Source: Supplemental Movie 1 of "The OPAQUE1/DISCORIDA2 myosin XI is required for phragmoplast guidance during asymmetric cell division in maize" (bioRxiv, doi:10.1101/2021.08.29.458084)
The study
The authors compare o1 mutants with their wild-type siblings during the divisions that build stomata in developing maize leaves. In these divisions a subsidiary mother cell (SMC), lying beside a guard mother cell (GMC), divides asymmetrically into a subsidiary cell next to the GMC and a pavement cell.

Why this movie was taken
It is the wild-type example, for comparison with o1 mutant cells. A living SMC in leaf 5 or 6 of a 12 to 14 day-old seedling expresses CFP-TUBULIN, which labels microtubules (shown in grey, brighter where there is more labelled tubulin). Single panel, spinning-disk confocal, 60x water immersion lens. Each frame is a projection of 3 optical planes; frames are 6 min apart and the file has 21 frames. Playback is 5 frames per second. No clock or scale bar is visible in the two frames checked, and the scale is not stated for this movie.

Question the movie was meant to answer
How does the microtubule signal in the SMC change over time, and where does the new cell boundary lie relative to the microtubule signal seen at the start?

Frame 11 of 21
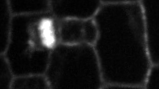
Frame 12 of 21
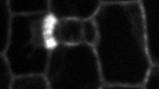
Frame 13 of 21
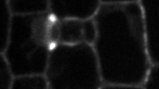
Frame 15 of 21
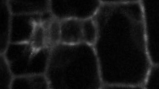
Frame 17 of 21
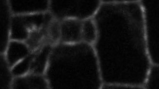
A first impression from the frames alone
The wall's curve may be a record of two positional cues: the centre stays where the midzone put it and only the edges bend toward the band site. Seen: the middle of the phragmoplast in frame 11 lies, by eye, at almost the same distance from the GMC as the middle of the faint band in frames 13-14 and of the finished arc in frames 19-21. Both edges shift toward the GMC between frames 11 and 13, most at the end that began farther away, and stop near the old preprophase band spots. Inference: the spindle midzone fixes the wall's centre while the cortical site captures only its margins, so the bow equals the offset between those two planes. It need not come from turgor or from the plate being wrapped around the nucleus. Established: phragmoplast edges are guided toward the cortical site in plant cells. The notes describe bending around the subsidiary nucleus but not this fixed centre.

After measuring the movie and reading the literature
Division wall bows because its edges move
In one normal dividing maize leaf cell, the middle of the structure that builds the new wall stayed almost still while its rims moved several pixels toward the site marked earlier, leaving a curved wall; what holds the middle in place was not tested, and a daughter nucleus filling the hollow of the curve could explain it equally well.

Maize subsidiary cells are cut off by a wall that bulges away from the guard mother cell. The first reader proposed that the spindle midzone fixes the wall's centre and only the edges bend toward the old preprophase band. The tests that would decide this (plate marker, nuclear marker, many cells, moving the nucleus) cannot be run here, so the cause is untested.

What is seen holds in the one wild-type cell. After registration the phragmoplast centre lies at x = 46.5 px in frame 11, 48.1 in frames 12-13 and 47.1 in frame 21. Between frames 11 and 13 the rims move 6.1 px (top, which began farther away) and 3.6 px (bottom), stopping 1.2-1.6 px short of the old band spots. The bow grows from 0.7 to 4.8 px by frame 14 and then holds. Thresholds and registration do not matter. 'Fixed' is too strong: the centre drifts back 1.0-1.4 px after frame 12, and its distance to the faintly fitted guard mother cell wall ranges over 3.7 px.

Two o1 mutant movies give a partial repeat. The centre is nearly still in 2 of 2. In Movie 3 both rims are captured, moving about 11-12 px while the apex moves about 2.5 px; the final bow is 9.9 px. In Movie 2 only the upper rim is captured and the wall is tilted and nearly straight. Across the two cells with both rims captured, the larger offset (13.2 against 7.1 px) goes with the larger bow, but bow equals offset in neither, and the trend follows from geometry.

Several results go against the midzone reading. The wild-type anaphase spindle is centred near x = 40, about 6 px from the disc one frame later; in Movie 3 the disc lies about 3 px from the metaphase gap and the apex moves 1.5 px away from the guard mother cell between frames 8 and 9. Movie 3 is already bowed while its rims are 8.5-9.3 px short of the band. The subsidiary nucleus appears to fill the hollow, fixed cells in Fig 2H,I have DNA there, and an o1 phragmoplast in Fig S8D is C-shaped before going astray. A nucleus blocking the centre while rims expand around it predicts the same numbers, so the claim that wrapping is not needed is unsupported.

The paper shows flat discs turning into curved ones (Fig 3, S8) without measuring centre or curvature in what I read; Fig S7 was not opened. Edge-by-edge guidance in these cells is known (PMC13615675). What is new is a small quantitative description of three cells.

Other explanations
1. Subsidiary nucleus as spacer or template (about 45%, compatible with edge guidance, not excluded). FOR: a dim space bounded by plate and GMC wall fills the concavity in frames 13-14; in Movie 3 the phragmoplast arcs around a round dark body in frames 9-12; Fig 2H,I have DNA in the concavity; in Fig S8D an o1 phragmoplast becomes C-shaped at 6 min and still goes astray. AGAINST: no decisive measurement; no nuclear marker in these movies.
2. Late turgor or wall relaxation as main cause (under 10%). AGAINST: wild-type bow is 4.8 px in frame 14 and 4.7 in frame 21. FOR, weakly: Movie 3 bow is 7.7-8.8 px in frames 9-11 and 9.9 at the end, measured slightly differently.
3. Drift, saturation or threshold artefact (under 5%). AGAINST: small drift; unregistered and multi-threshold values agree.
4. The 'middle' in frames 13-14 is perinuclear microtubules rather than plate (about 15%). The position matches the later arc, but there is no plate marker.

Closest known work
Nearest opened: PMC13615675 (by keyword), katanin in maize asymmetric divisions. It calls subsidiary mother cell divisions 'highly curved' and shows that with one-sided TAN1 the phragmoplast goes to that side and is misoriented on the other (6 of 6). Same: edge-by-edge guidance by the division site. Differs: no tracking of the centre or curvature-offset comparison in the passages read.
PMC4171706 (opened by keyword): myosin VIII in moss and tobacco; the cortical site guides expansion and spindle midzone orientation limits plate error. Same: two inputs. Differs: orientation, not curvature.
Seen only as search openings: PMC11234383, PMC10291019, PMC9072379. Not in the open collection: PMC10118269, PMC6241273. Older electron microscopy of grass and Tradescantia subsidiary cells and soap-film models are leads from memory, untested.
Left as new: only the numbers for how little the centre moves while the edges travel, in 3 cells.

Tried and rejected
Drift, saturation and threshold dependence as causes of the still centre: rejected. Late turgor as the main cause: disfavoured. Strict equality of bow and offset: rejected, 0 of 2. Strictly fixed centre: rejected (1.6 px excursion; 3.7 px range relative to the GMC wall). Edge fits in frames 15-18 discarded. Movie 3 frame 5 registration failed in y, so only x was used. Some Movie 2 row fits jump to the side wall (rows 54-62, frames 17-26) and were ignored.

